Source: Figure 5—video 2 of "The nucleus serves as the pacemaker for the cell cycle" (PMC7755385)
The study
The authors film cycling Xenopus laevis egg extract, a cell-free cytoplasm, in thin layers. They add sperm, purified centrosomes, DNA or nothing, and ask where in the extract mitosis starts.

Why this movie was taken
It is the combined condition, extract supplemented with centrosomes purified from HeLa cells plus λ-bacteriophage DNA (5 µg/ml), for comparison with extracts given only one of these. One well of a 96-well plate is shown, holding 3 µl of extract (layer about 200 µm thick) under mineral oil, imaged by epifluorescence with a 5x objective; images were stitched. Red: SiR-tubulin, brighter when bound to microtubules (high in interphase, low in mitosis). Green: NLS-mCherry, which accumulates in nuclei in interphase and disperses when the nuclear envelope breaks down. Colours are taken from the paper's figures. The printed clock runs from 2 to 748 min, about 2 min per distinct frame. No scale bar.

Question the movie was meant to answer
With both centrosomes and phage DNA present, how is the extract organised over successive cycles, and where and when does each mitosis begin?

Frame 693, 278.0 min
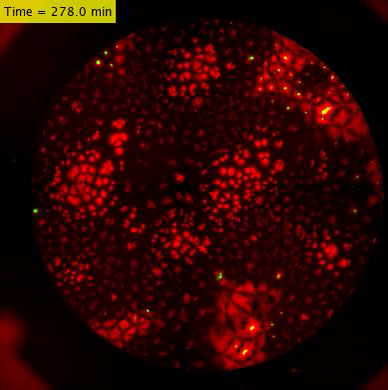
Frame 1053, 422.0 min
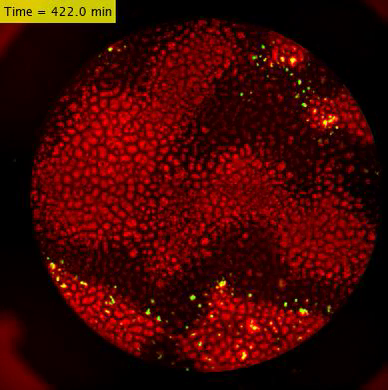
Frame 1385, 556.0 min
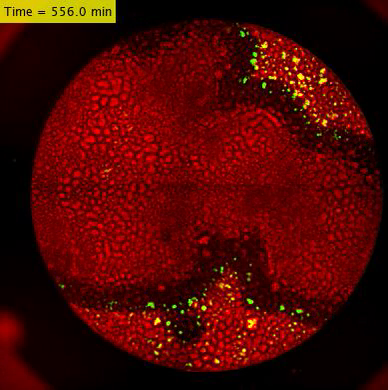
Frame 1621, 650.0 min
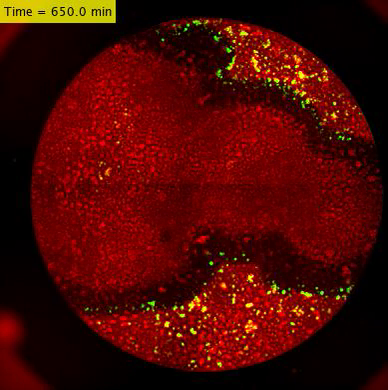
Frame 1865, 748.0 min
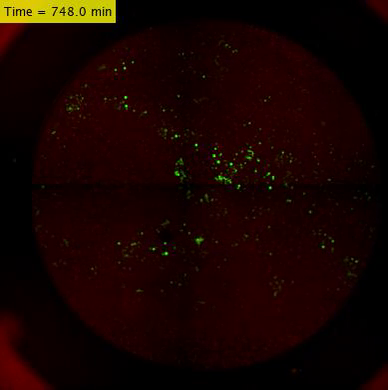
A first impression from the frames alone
The first nuclei to refill with NLS-mCherry mark where the next mitosis starts, down to individual clusters. Seen: the few nuclei already filled at 492 min include a faint punctum at the far left, and the first clearing at 514 min sits on it. At 576 min one of the brightest left clusters lies where the first clearing opens at 598 min. The same cluster refills early at 640-660 min, and the last local clearing (694-704 min) opens around or right beside it. At 386 min the few filled left nuclei lie inside the region that clears first. The notes describe early clearings as near puncta; here early import seems to forecast which punctum fires. Inference: import onset or rate, not the mere presence of a nucleus, may set the pacemaker. This would explain why most nuclei start no wave and why the bright late-filling nuclei at the upper right lag. The main confound is that early exit gives both early import and early re-entry.

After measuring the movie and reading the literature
Early-filling nuclei mostly echo the previous wave
In this frog egg extract the next mitosis starts beside one of the earliest nuclei to refill, but the very first group to refill started it in only 2 of 7 cycles, fewer than the group that entered the previous mitosis first (6 of 7), so early filling looks mainly like a trace of the earlier wave.

The claim that import sets the pacemaker needs nuclei matched for exit time, or import to be altered. The second cannot be done on a movie. The first was tried and came out mostly against the claim.

The positions are real. In this well a nucleus beside the first clearing was among the 11 earliest importers in 7 of 7 cycles, beyond chance in 6. The 492 min punctum lies on the next clearing, and the brightest cluster at 576 min lies where the following one opens. But the stronger wording fails: the first source to refill was the first to fire in 2 of 7 cycles, against 5 of 7 for the first to exit and 6 of 7 for the first to have entered before.

The two clear mitoses cited split. Before the one at 509 min, cluster A refilled 7 min after its neighbours and fired 5 min before them. Before the next, C refilled 13 min ahead of A and fired 6 min ahead, although A had exited slightly earlier. Regression in both cycles is within a rotation null. The last clearing, at 694-704 min, belongs to a loss of microtubules without recovery.

Over all nuclei, exit time keeps a local partial correlation of 0.81 with next entry, onset only 0.16. Where two sources disagree, import order is right in 11 of 31 pairs here, 10 of 50 with phage DNA alone and 13 of 62 with sperm. Part of that deficit is timing noise: with larger import gaps the pairs here are about even (6 of 13), but not in the other two movies.

The simplest account is inherited phase (about 75%): a leading region enters, exits, rebuilds nuclei and leads again. That cause is inferred. Results on the other side are a residual link in 7 of 8 cycles of one sperm movie and 3 of 7 here, and the single takeover by C. These could be a real contribution of import or a second noisy clock of phase.

The source paper shows this condition in Fig 5E, up to M10, with nuclei as sources; it does not examine refill order. Nolet et al. already tied pacemakers to nuclei that import more, and slowed the cycle with an import inhibitor. What is left is a descriptive variant of that rule, not established as a cause by this movie.

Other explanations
(a) Import onset or rate itself helps set the pacemaker (about 15%). For: M13; sperm residual in 7 of 8 cycles; main residual in 3 of 7; large-gap pairs even in the main movie. Against: M12 reversed; leader test 2 of 7, 0 of 6 and 4 of 8 (tied); null in both cited cycles; pairs in phage and sperm. The residual could also come from nuclear onset being a second noisy clock of phase (inference). Import rate: brightness about 19 min after exit gives partials of only -0.19 to 0.02.
(b) Total nuclear content marks the pacemaker, as published for tubes (about 5%). For: C has the largest NLS sum of the left clusters and wins M13. Against: C exceeded A and B at M9-M12 without leading; F exceeded C at M9-M11 and M13 without leading; maximum brightness has partials of -0.02 to 0.21, the wrong sign, here, though the expected sign in 8 of 8 sperm cycles (-0.04 to -0.39).
(c) Detection effect: big clusters cross a threshold sooner, and any spot near several nuclei has an early one (about 5% as whole account). For: null median percentile is already 0.27-0.42. Against: the leader is beyond that null in 6 of 7 cycles. Relative-threshold onset gives a larger partial (0.30) but is biased, because later entry allows a higher maximum.

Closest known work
PMC7314552 (Nolet et al. 2020; opened, passages) is the nearest. In tubes of Xenopus extract, pacemakers lie near nuclei brighter from more GFP-NLS import; in 90% of analysed experiments highest GFP-NLS intensity and/or widest nuclear spacing predicted the pacemaker; importazole lengthens the cycle; stronger import in modelled nuclei moves the pacemaker to them. Same: import linked to pacemaker place, and a global import block. Different: intensity averaged over interphase, not refill order; no control for local exit time in the passages read. Left as new: the refill-order description in 2D and its test against exit time, which came out mostly negative.
PMC7755385 (source; opened): nuclei as sources; refill order untested.
PMC11237086 (not opened, abstract): wave speed, not source choice.

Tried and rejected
Brightness after exit and maximum brightness as predictors: weak or inconsistent across movies. Import lag after exit: rho 0.04-0.23 with interphase length; it ranks the top three sources at percentile 0.15, worse than onset 0.04, exit 0.05, previous entry 0.06. Relative-threshold onset: biased by entry time. Onset thresholds 10, 15 and 25 and larger gaps: they remove import's deficit in this movie's pairs but not in phage or sperm. Fig1-video1: no nucleus measured within 14 px of the leader, set aside. An early misreading of the target as (57,207) was corrected to (78,195). Six literature searches found no paper on refill order.

